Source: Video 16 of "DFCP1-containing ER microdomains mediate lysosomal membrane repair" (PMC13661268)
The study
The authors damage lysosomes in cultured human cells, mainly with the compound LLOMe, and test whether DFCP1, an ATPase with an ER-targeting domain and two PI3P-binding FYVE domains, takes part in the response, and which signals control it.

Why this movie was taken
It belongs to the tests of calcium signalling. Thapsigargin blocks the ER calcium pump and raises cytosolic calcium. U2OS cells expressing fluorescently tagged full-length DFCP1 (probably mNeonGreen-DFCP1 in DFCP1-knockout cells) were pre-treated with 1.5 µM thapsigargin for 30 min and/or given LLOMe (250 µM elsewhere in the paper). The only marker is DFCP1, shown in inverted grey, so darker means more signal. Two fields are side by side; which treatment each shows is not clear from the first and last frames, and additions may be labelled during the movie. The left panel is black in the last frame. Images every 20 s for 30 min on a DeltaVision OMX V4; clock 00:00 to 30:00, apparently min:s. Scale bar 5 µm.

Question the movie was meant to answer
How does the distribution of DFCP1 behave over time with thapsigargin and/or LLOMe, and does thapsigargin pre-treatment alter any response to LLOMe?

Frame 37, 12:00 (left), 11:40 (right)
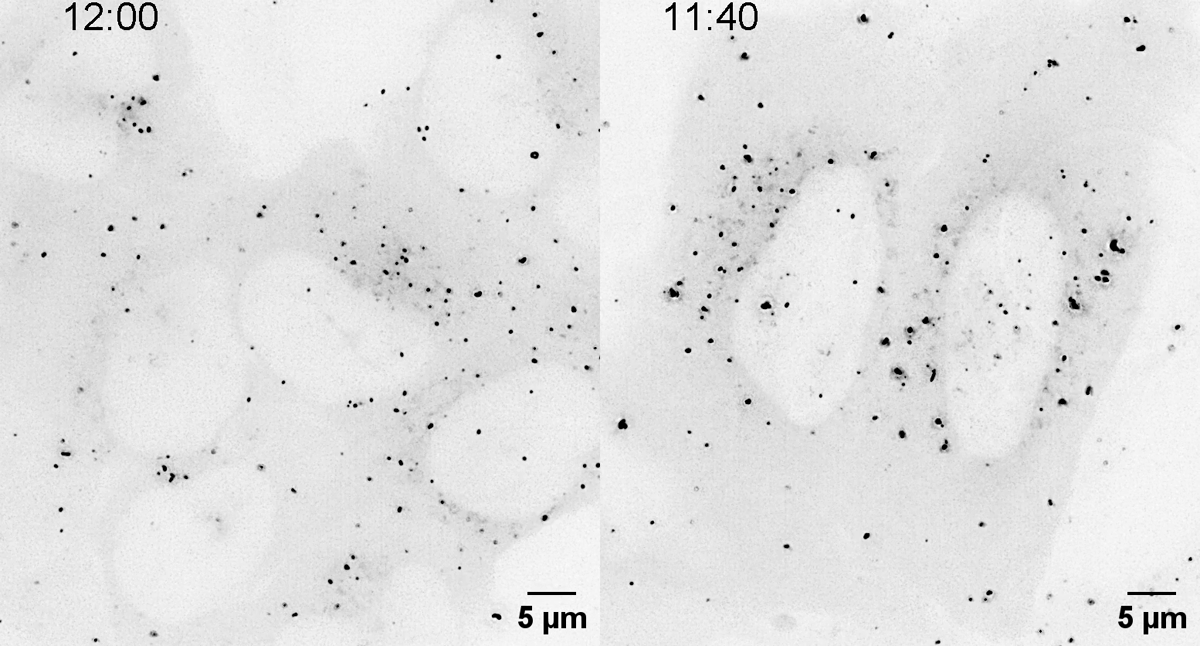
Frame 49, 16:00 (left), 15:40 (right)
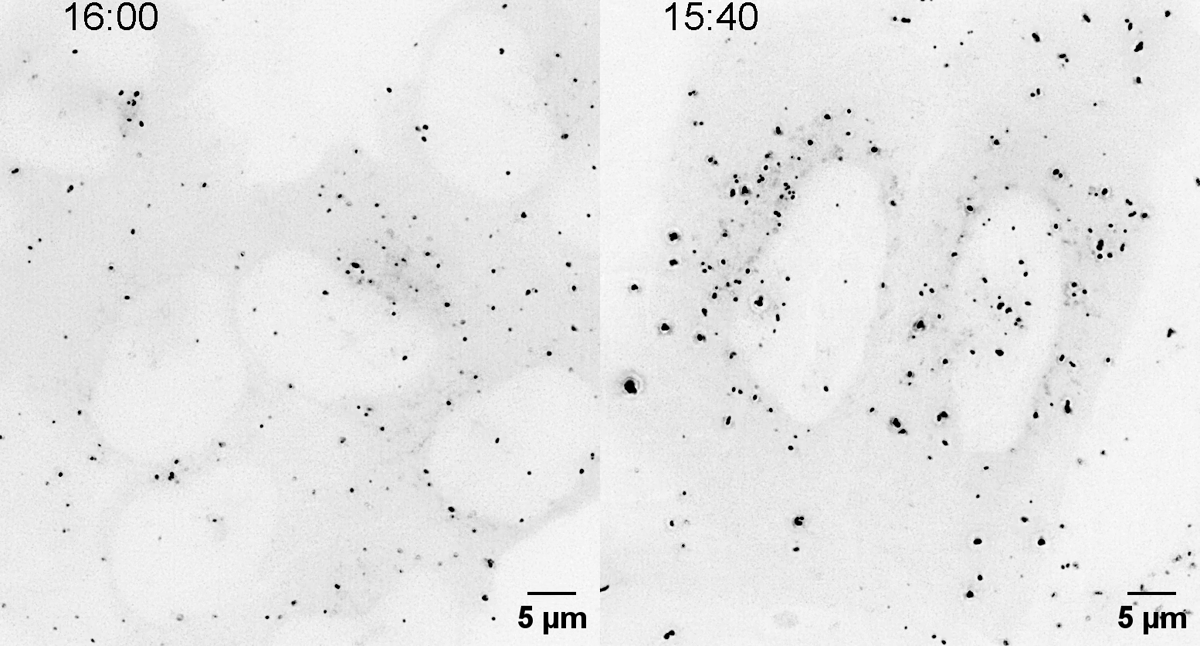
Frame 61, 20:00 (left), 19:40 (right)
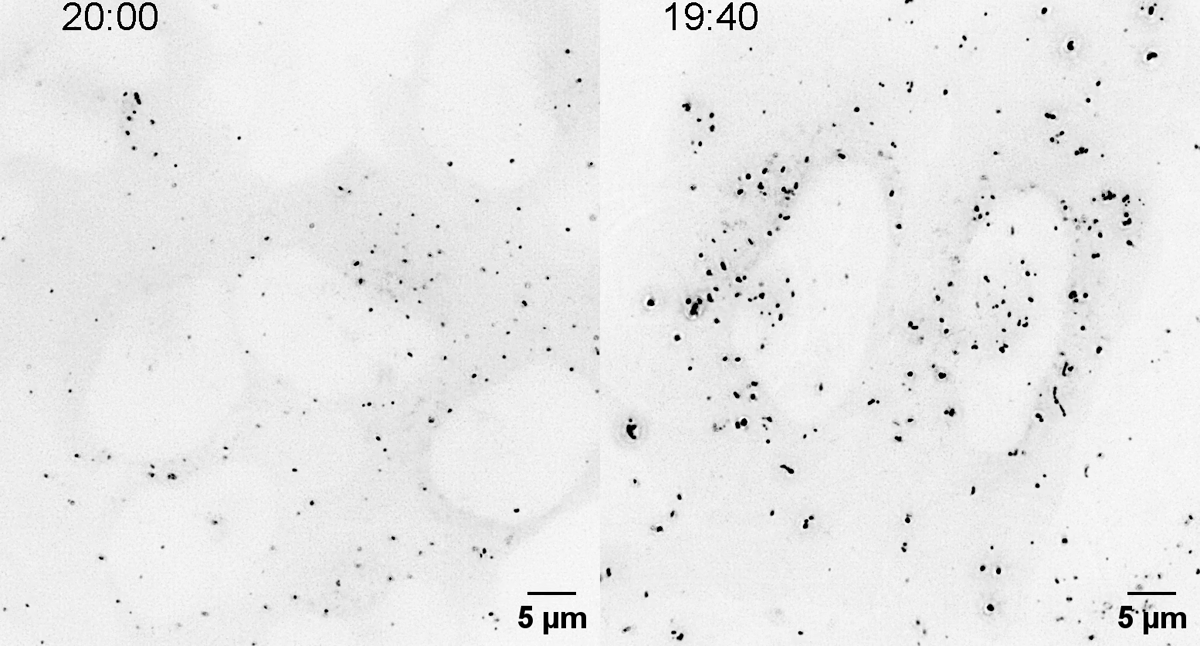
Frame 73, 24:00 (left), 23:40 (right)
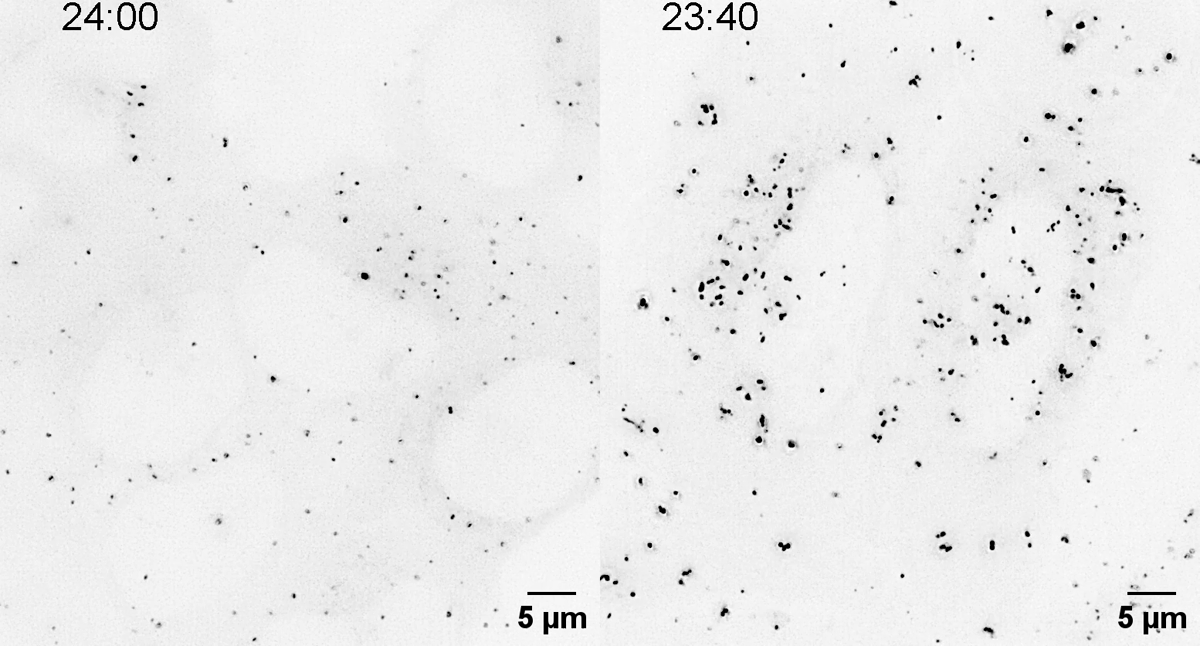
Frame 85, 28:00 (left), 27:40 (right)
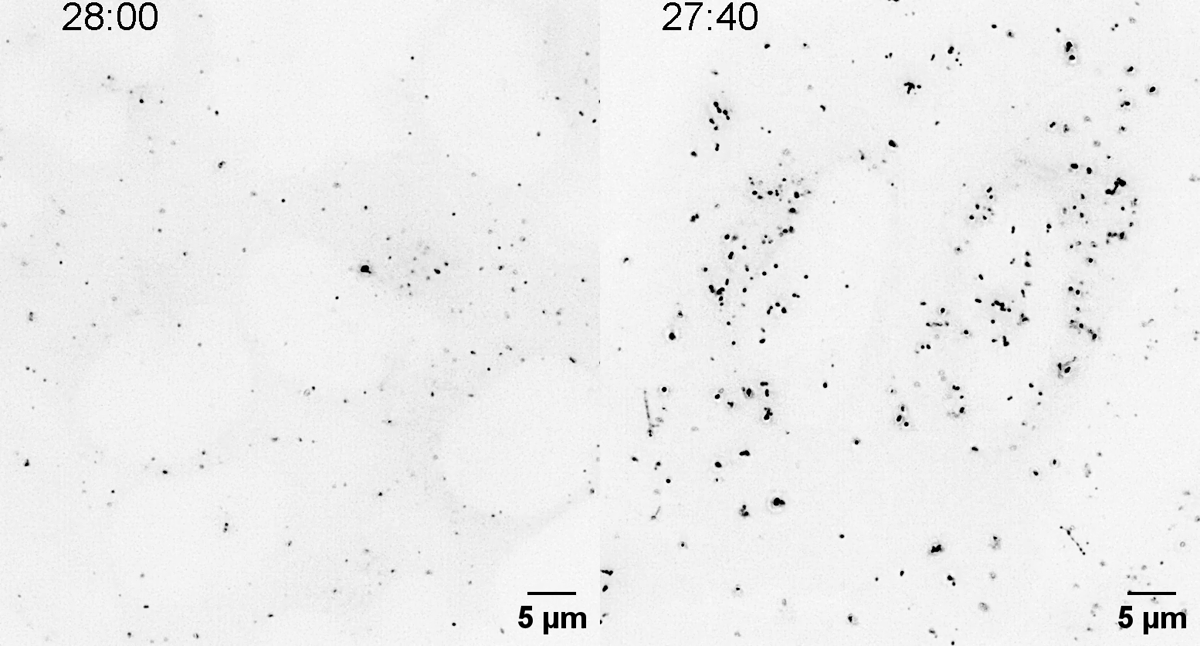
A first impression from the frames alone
First-wave DFCP1 tubules grow, bend, thicken and end as compact bodies. Frames show a dark, straight DFCP1 strand nearly 5 µm long at 17:00. It is shorter and thicker by 17:40. A second strand beside it grows to about 4 µm by 19:00-19:20, curves at 19:40, and by 20:20 only short lobed bodies remain at that place. A continuous line that bends and then becomes beads suggests a membrane tube that retracts or breaks up (inference). In other work, damaged lysosomes form LRRK2-dependent tubules. DFCP1 is an ATPase linked to omegasome constriction, so DFCP1 on tubes that end as beads raises the possibility that it acts in tubule scission, not only at autophagosome sites. An ER strand remains an equal alternative.

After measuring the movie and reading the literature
Repair-protein strands stretch and collapse after lysosome damage
In two movies of cells whose lysosomes were damaged, three strands of the ER protein DFCP1 that were followed in detail drew out to several micrometres and shrank back to small bodies within minutes; what the strands lie on, what makes them form, and whether DFCP1 cuts them were not tested.

When lysosomes are injured, the ER protein DFCP1 gathers on small ER patches that partly encircle them. The first reader saw some of this signal draw out into strands that bend, thicken and end as compact bodies, and asked whether DFCP1 cuts tubules.

That question cannot be answered here. It needs ER and lysosome markers, faster frames and ATPase-dead DFCP1, and none was available for these strands.

What is seen is real but rare. Both named strands are present: one appears within a 20 s step at about 4 µm and shortens to 2.3 µm over five frames; the other grows from a body, reaches about 4 µm and is gone by frame 65. With LLOMe alone, a 6.7 µm strand leaves a large body, separates and shortens to 1.4 µm in about 3.5 min. So 3 of 3 strands followed in detail, in two movies, grew from bodies and shortened. Two more in the main movie were not followed to an end.

Several measurements go against the first reading. Strand 1 does not measurably thicken. Strand 2 has gaps at frame 59 and is whole at frame 60, so beading is not simply the end. Strands are present to the last frame. The cause is also not shown: the strict detector gave 19 detections in 80 frames after LLOMe, but 2 in the 11 frames before it, a similar rate. Those two were not examined closely and may be merged spots. The left field, inferred to be thapsigargin only, gave 1 in 91 frames, but its foci were fading. Strands without thapsigargin in one movie show only that the drug is not required.

What is inside the strands is open. In other movies short DFCP1 rods lie along ER, beside LAMP1 and on galectin rings, so an ER domain is likely. Some strands look hollow by eye, but averaged profiles did not show two walls in 8 frames tested, and the images are deconvolved. An ER strand alone is my likeliest version; a lysosomal tubule, another organelle or a row of spots remain possible.

The paper already reports fusion and fission of DFCP1 structures and tubular PI3P domains, and its legend for this experiment gives foci counts only. Its figures could not be opened. LRRK2-driven lysosomal tubules that retract and undergo fission are published. What remains new is small: the length and short life of three DFCP1 strands.

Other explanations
1) DFCP1 on an ER strand with no other organelle as core, about 40% (the favoured version). For: ER-bound protein, width near the optical limit, single-peaked profiles. Against: hollow or banded look by eye only.
2) DFCP1-bearing ER along a lysosomal tubule (LRRK2/JIP4 type or other), about 20%. For: LLOMe-treated U2OS cells form tubules that extend, retract and undergo fission, with sorting controlled by the ER. Against: described there at 2 h with transfected LRRK2; here about 13 min, no marker; two-wall test did not come out for it.
3) ER round another long organelle such as a mitochondrion, about 10%. For: DFCP1 domains engulf mitochondria in other conditions. Against: no marker.
4) Separate spots in a row or moving along a track, about 15%. For: gaps at frame 59, beads at 85-88. Against: unbroken line in most frames and bending as one object, on clipped signal.
5) Display, motion or stitching artefact, about 2%: strands persist and bend over many frames.
Remaining about 13%: other or mixed.
Separate from these: ATPase-driven tubule scission, about 5%. The ATPase mutants persist longer at damage sites; that concerns foci, not tubules.

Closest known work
Nearest opened: PMC13661268, the source (opened in large part). Same cells and treatment; already reports fusion and fission of DFCP1 structures and tubular PI3P domains. Left as new: lengths and minutes-scale shortening of 3 followed DFCP1 strands, in the text read.
PMC12459091 (passages read): LLOMe-induced lysosomal tubules in U2OS that extend, retract and undergo fission. Similar shape; different marker, time (2 h) and LRRK2 transfection; DFCP1 not in the passages read.
PMC10329651 (passages read): DFCP1 is a dynamin-related ATPase needed to constrict large omegasomes. Same protein; autophagy, not lysosome-damage strands.
Not opened beyond the search abstract: PMC10761139 (same omegasome claim), PMC5412567 (ER contacts promote endosomal tubule fission), PMC11245118 (ER-associated actin at lysosome fission sites).

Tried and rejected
Loose detector (skeleton length over 1.5 µm) also caught the LLOMe card and several objects in the right panel before LLOMe; the stricter one still found 2 there, so a before/after claim was dropped. Thickening by transverse width: not found. Two-wall tube by averaged profiles: not found in 8 frames. Thapsigargin as a requirement: against, strands form without it. A rate comparison between treatments was not made: one field each and different display scaling. Checks gave no usable output.

